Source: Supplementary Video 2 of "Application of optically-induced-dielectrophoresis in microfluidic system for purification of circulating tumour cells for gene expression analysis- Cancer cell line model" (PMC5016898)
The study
The authors build a T-shaped microfluidic chip in which projected light patterns act as virtual electrodes (optically induced dielectrophoresis, ODEP), and test it for separating cancer cells from leukocytes. The model is human prostate cancer PC-3 cells spiked into blood from healthy donors, after depletion of red cells and CD45-positive leukocytes; cells are suspended in sucrose solution.

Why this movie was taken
It is one of three clips accompanying the figure of the isolation procedure. Which step it shows is inferred from the frames: probably the one using a rectangular light bar in the side microchannel (400 µm wide), seen as the clear vertical strip between two dark walls and opening into the main channel at the top. Single bright-field view, no fluorescence; the yellow-orange band is projected light (nominal width 150 µm, set speed 100 µm/s), not a cell marker. Chosen settings were 8 V, 100 kHz. No clock or scale bar is printed.

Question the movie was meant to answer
How do cells in the side microchannel behave when a light bar is moved through it?

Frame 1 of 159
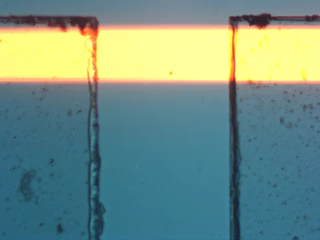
The system is a living cell suspended in sucrose solution, whose membrane lets an electric field move it. An intact membrane insulates a conductive cytoplasm, so under an AC field charge builds up at the cell's interfaces and the cell becomes polarised. Where light strikes the chip's photoconductive floor, more of the voltage drops across the liquid above it, and the field changes most steeply at the edges of the light. In low-conductivity sucrose at about 100 kHz, viable cells are generally drawn toward the strong field. This pull grows roughly with cell volume but drag only with radius, so PC-3 cells, typically larger than leukocytes, should keep up with a faster bar. The movie tests whether cells follow the bar, lag or are left behind.

At present the side channel is almost empty of cells. One compact dark body, probably a cell, lies within the bar near its inner edge, about 160 µm inside the side channel. Scaled to the 400 µm channel it looks about 8 µm across, but the bright projection shrinks it: in the companion isolation clip, a labelled body measures about 15 µm against the dark floor and only about 10 µm inside the light. Size therefore cannot separate a leukocyte from a PC-3 cell, and bright field gives no identity. The specks beyond the walls lie outside the channel and are probably not suspended cells. One frame cannot show whether the cell is held by the field or simply resting there.

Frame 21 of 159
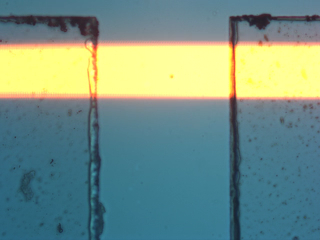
The probable cell is free to move, but the bar is not yet carrying it. The light stays still for about the first ten frames, and so does the cell. The bar then advances roughly 50 µm into the side channel, while the cell starts moving slightly later and covers only about 10 µm in the same direction. It therefore slips back from near the leading edge toward the middle of the bar.

This fits a force that acts mainly at the light's edges. Inside a broad lit area the field is strong but fairly even, so a polarised cell feels little net pull and viscous drag can leave it behind. Its movement picks up toward the end of the interval, perhaps from a weak residual gradient or from liquid stirred by the field. Faint specks deeper in the channel do not shift, which argues against strong bulk flow, though they may be stuck down. The real test will come when the trailing edge reaches the cell. The specks beyond the walls stay fixed, supporting the view that they are not suspended cells.

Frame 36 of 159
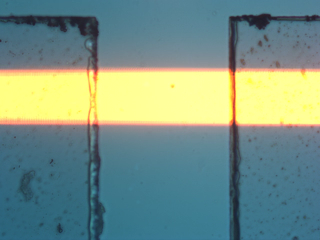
The probable cell is now being moved deeper into the side channel, though not fast enough to keep up with the light. The bar advances about 80 µm and the cell about 30 µm in the same direction, more than a third of the bar's travel compared with about a fifth before. The cell therefore drops from near the middle into the trailing half of the bar, about 50 µm ahead of the rear edge.

This sustained movement suggests that the lit area is not entirely free of force. The field rises from dark to lit liquid across the rear edge, and that gradient may reach some distance into the bar and push the polarised cell inward, which here means forward, with viscous drag limiting its speed. Liquid flow could also carry it: the faint specks deeper in the channel still do not move, but if stuck down they cannot rule that out. If the push from the rear edge dominates, the lag should stop growing as the edge approaches.

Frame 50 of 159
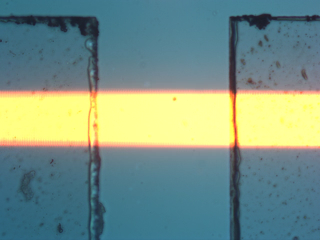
The cell is now pushed forward more strongly as the rear edge of the light closes in, as expected if the rise in field across that edge drives a polarised cell into the light. Over the interval the bar advances roughly 70 µm and the probable cell about 40 µm, more than half the bar's travel compared with over a third before. Most of the speed-up comes in the last third, when the cell covers about three quarters of the bar's step, and its distance from the rear edge, now about 20 µm, shrinks more slowly.

The forward push is therefore approaching the drag the cell meets at bar speed, though the lag has not yet stopped growing. A steady channel flow would not readily explain this edge-dependent speed-up, but field-driven stirring near the edge could. A faint speck in the channel stays in place as the rear edge passes over it, so it is probably stuck down or weakly polarisable. The cell also begins to slip sideways along the bar, by about 6 µm. None of this identifies it as PC-3 or leukocyte.

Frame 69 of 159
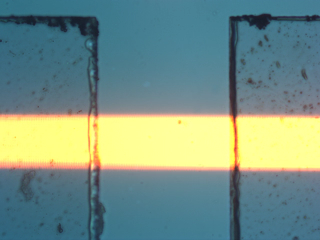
The probable cell is now being carried by the light at the light's own pace: the bar and the cell each advance about 70 µm, and the cell stays roughly 20 µm ahead of the rear edge. At this distance the inward push from the rear edge is probably strong enough to balance viscous drag, as predicted if the lag stops growing when the edge approaches.

The test has also become easier, because the bar covers about 18 µm per new image, against about 25 µm while the cell was falling behind. Each image is held for four or five frames, so finer changes of pace cannot be read. The cell takes the same steps as the bar, which steady flow along the channel would not easily explain, although stirring tied to the edge still could.

The cell also drifts about 15 µm sideways along the bar. A uniform straight edge should give little force in that direction, and the bar is tilted by far too little to account for it, so this probably reflects weak local flow or uneven illumination. Trapping therefore seems firm across the bar but loose along it. The cell's identity remains unknown.

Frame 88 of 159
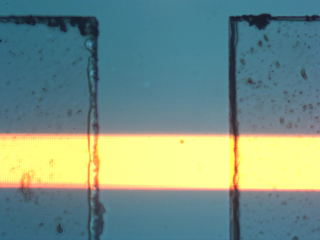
The cell is still travelling with the light into the side channel. The bar and the cell each advance about 60 µm, and the cell stays about 20 µm inside the rear edge. The bar's steps between images vary about twofold, and the cell's steps match them closely, so this gap barely changes. The sideways drift continues but is weaker, about 8 µm.

The force balancing drag must point away from the rear edge, into the light. The likely source is the rise in field from dark to lit liquid, which draws a polarised cell inward. Repulsion from a field peak at the edge would look similar, so this movement alone cannot settle the sign of the cell's polarisation. In a related light-driven chip, however, cells are attracted into the light while repelled microbeads sit outside it (PMC7438881), which makes attraction into the strong field the likelier reading. The nearly constant gap suggests that the inward force climbs steeply near the edge, so small shifts can balance different drags.

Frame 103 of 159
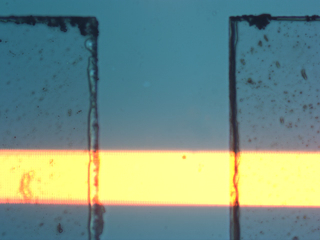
The probable cell is still carried by the light, and its electrical response shows no sign of fading. Over this interval the bar advances about 50 µm and the cell about 45 µm, so it stays just under 20 µm inside the rear edge. The bar's pace is nearly steady. Midway the cell may lose a few micrometres to the edge and then regain them, as expected if the inward push grows when the edge closes in, but the difference is close to measurement error.

In other work, cells with leaky membranes lose ions into sucrose and polarise differently, so an unchanged hold fits an intact membrane, though it does not prove viability. The cell also drifts about 5 µm further along the bar, still loosely confined in that direction. A faint speck under the light inside the channel stays put, probably because it is stuck down. With only one carried cell, the movie still cannot show size-based separation.

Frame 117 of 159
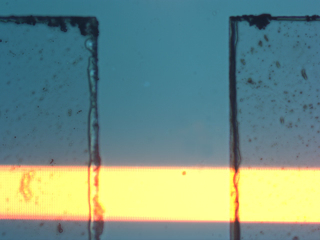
The probable cell is still carried at the light's own pace, with push and drag in steady balance. The bar and the cell each advance about 50 µm without a clear pause, and the cell stays just under 20 µm inside the rear edge. If the bar runs at its set 100 µm/s, drag on a sphere of 10 to 15 µm in dilute sucrose would be roughly 10 to 20 pN, and more close to the floor. The upper size matters because bright light makes the cell look smaller than it is. The inward electrical force must at least match that drag, unless liquid dragged along by the edge helps.

What has changed is the sideways drift: it shrank over earlier intervals and has now essentially stopped. The cell is about 470 µm from the main channel, so liquid stirred at the junction has probably died away at this depth. Alternatively, the cell has settled where the bar's illumination is locally balanced, so being "loose along the bar" may not hold everywhere.

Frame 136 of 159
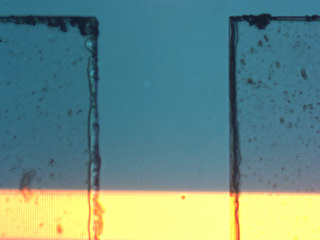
The probable cell still keeps pace with the light, and the inward push may have a reserve. The bar and the cell each advance about 75 µm, and the cell ends about 540 µm from the main channel. The last step is the longest of the interval, about 25 µm against an average of about 17 µm for the three before it, and the cell covers all of it. Drag rises in proportion to speed, so if that step is real the push rose by about half while the gap stayed near 16 µm, within measurement error. Because the picture refreshes only about every fifth frame and not quite regularly, a single long step is weak evidence, and the same applies to the bar's earlier apparent slowdowns.

Sideways drift remains negligible. A faint speck in the channel is left behind the bar, probably because it is stuck down. Carriage thus appears selective for a free, polarisable body, though its identity is still unknown.

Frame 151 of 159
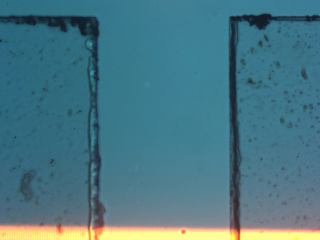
The probable cell now keeps up with a faster light bar, but rides closer to the rear edge, as expected if the inward push strengthens there. The bar advances about 115 µm and the cell about 106 µm, and each new image carries the bar about 38 µm, roughly twice its step over most of the last interval. The cell's centre moves from about 16 µm inside the edge to about 12, then 10, then 7 µm. It loses a little ground at every step, so push and drag have nearly but not clearly reached a new balance.

This supports a real rise in speed: changed image timing alone would not bring the cell nearer the edge. It also weakens the earlier force estimate, because 100 µm/s may describe this faster phase rather than the earlier one. The cell is probably nearer its limit, since a still faster bar could slip past it. It shows no sideways drift, about 650 µm from the main channel, and its identity remains unknown.

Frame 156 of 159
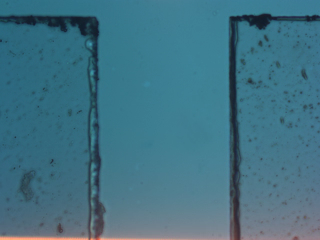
The probable cell has very likely been carried out of view by the light. The rear edge advances about 33 µm, close to its recent per-frame pace, until only a thin strip of light remains in the field. The liquid behind it, including the spot where the cell last sat, is clear. Had the push failed and the bar slipped past, the cell should be lying there. To disappear, it must have moved at least about 25 to 30 µm deeper, so the balance between push and drag held for most of this short stretch, though its gap to the edge can no longer be measured.

Faint specks in the channel stay behind, as before, so the sweep removes this body without clearing everything. Overall, the cell slipped back through the bar, then rode inside its rear edge. This shows that a light bar can transport a single suspended cell, but not that it separates PC-3 cells from leukocytes.

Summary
Projected light makes the chip's floor conductive, so liquid above the bar carries a stronger AC field than the dark liquid around it. An intact cell in low-conductivity sucrose polarises, and field gradients at the light's edges push it against viscous drag. The movie prints no clock and its picture refreshes only about every fifth frame, so times are frame numbers and only average paces are reliable. One probable cell, 8 to 11 µm across in the bright light and probably larger in truth, starts inside the bar near its leading edge. The light rests for about ten frames. Until about frame 50 the cell moves more slowly than the bar and slips back through it, speeding up as the rear edge nears. From roughly frame 50 to 136 the bar is on average slower and the cell travels at its pace, 15 to 20 µm inside the rear edge, where inward push and drag probably balance. Around frames 136–151 the bar advances about twice as far per image and the gap shrinks steadily to about 7 µm. By frame 156 the cell has very likely been carried out of view, more than 500 µm from its start.

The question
The movie partly answers the question. A free, suspended body first lags, then is carried just inside the trailing edge and moves deeper into the side channel with the light. Frames 1 to 50 show the lag, frames 50, 88 and 136 the carriage, and the clear liquid behind the bar at frame 156 argues against the cell having been dropped. Faint specks stay in place, so the bar does not sweep everything. The movie follows only one probable cell, with no identity marker, no light-off control and no second cell type. In the companion Supplementary Video 1, a ring of light brings a single labelled body into a similar channel mouth, so this may be such a selected cell, but the link is not shown. The movie therefore shows transport, but not whether PC-3 cells and leukocytes behave differently or stay viable.

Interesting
1. The cell rides closer to the rear edge when the bar speeds up (frames 136–151). The inward push may steepen toward the edge, giving each cell a speed limit set by its size and membrane properties. Confidence is moderate, because the gap is about one cell diameter or less and image timing is uncertain. Stepping bar speed on a timed recording, with sized PC-3 cells and leukocytes, would test this.

2. The cell drifts about 40 µm along the bar, more than half of it between frames 50 and 88, and stops by about frame 112. The bar's slight tilt is too small to explain it. Residual junction flow or uneven illumination could be responsible, and confidence in either cause is low. Tracer beads, with voltage on and off, and a map of light intensity would separate them.

3. Specks in the channel stay put as the light passes. They may be stuck down, or debris or damaged cells that polarise weakly. Adhesion seems likelier, but confidence is low. In Supplementary Video 1 a moving bar carries some bodies inside its trailing edge, pushes others ahead of it and leaves others behind, so responses to the same light do differ. Gentle flow would test adhesion, while a viability dye and a frequency sweep would show whether membrane damage alters carriage.

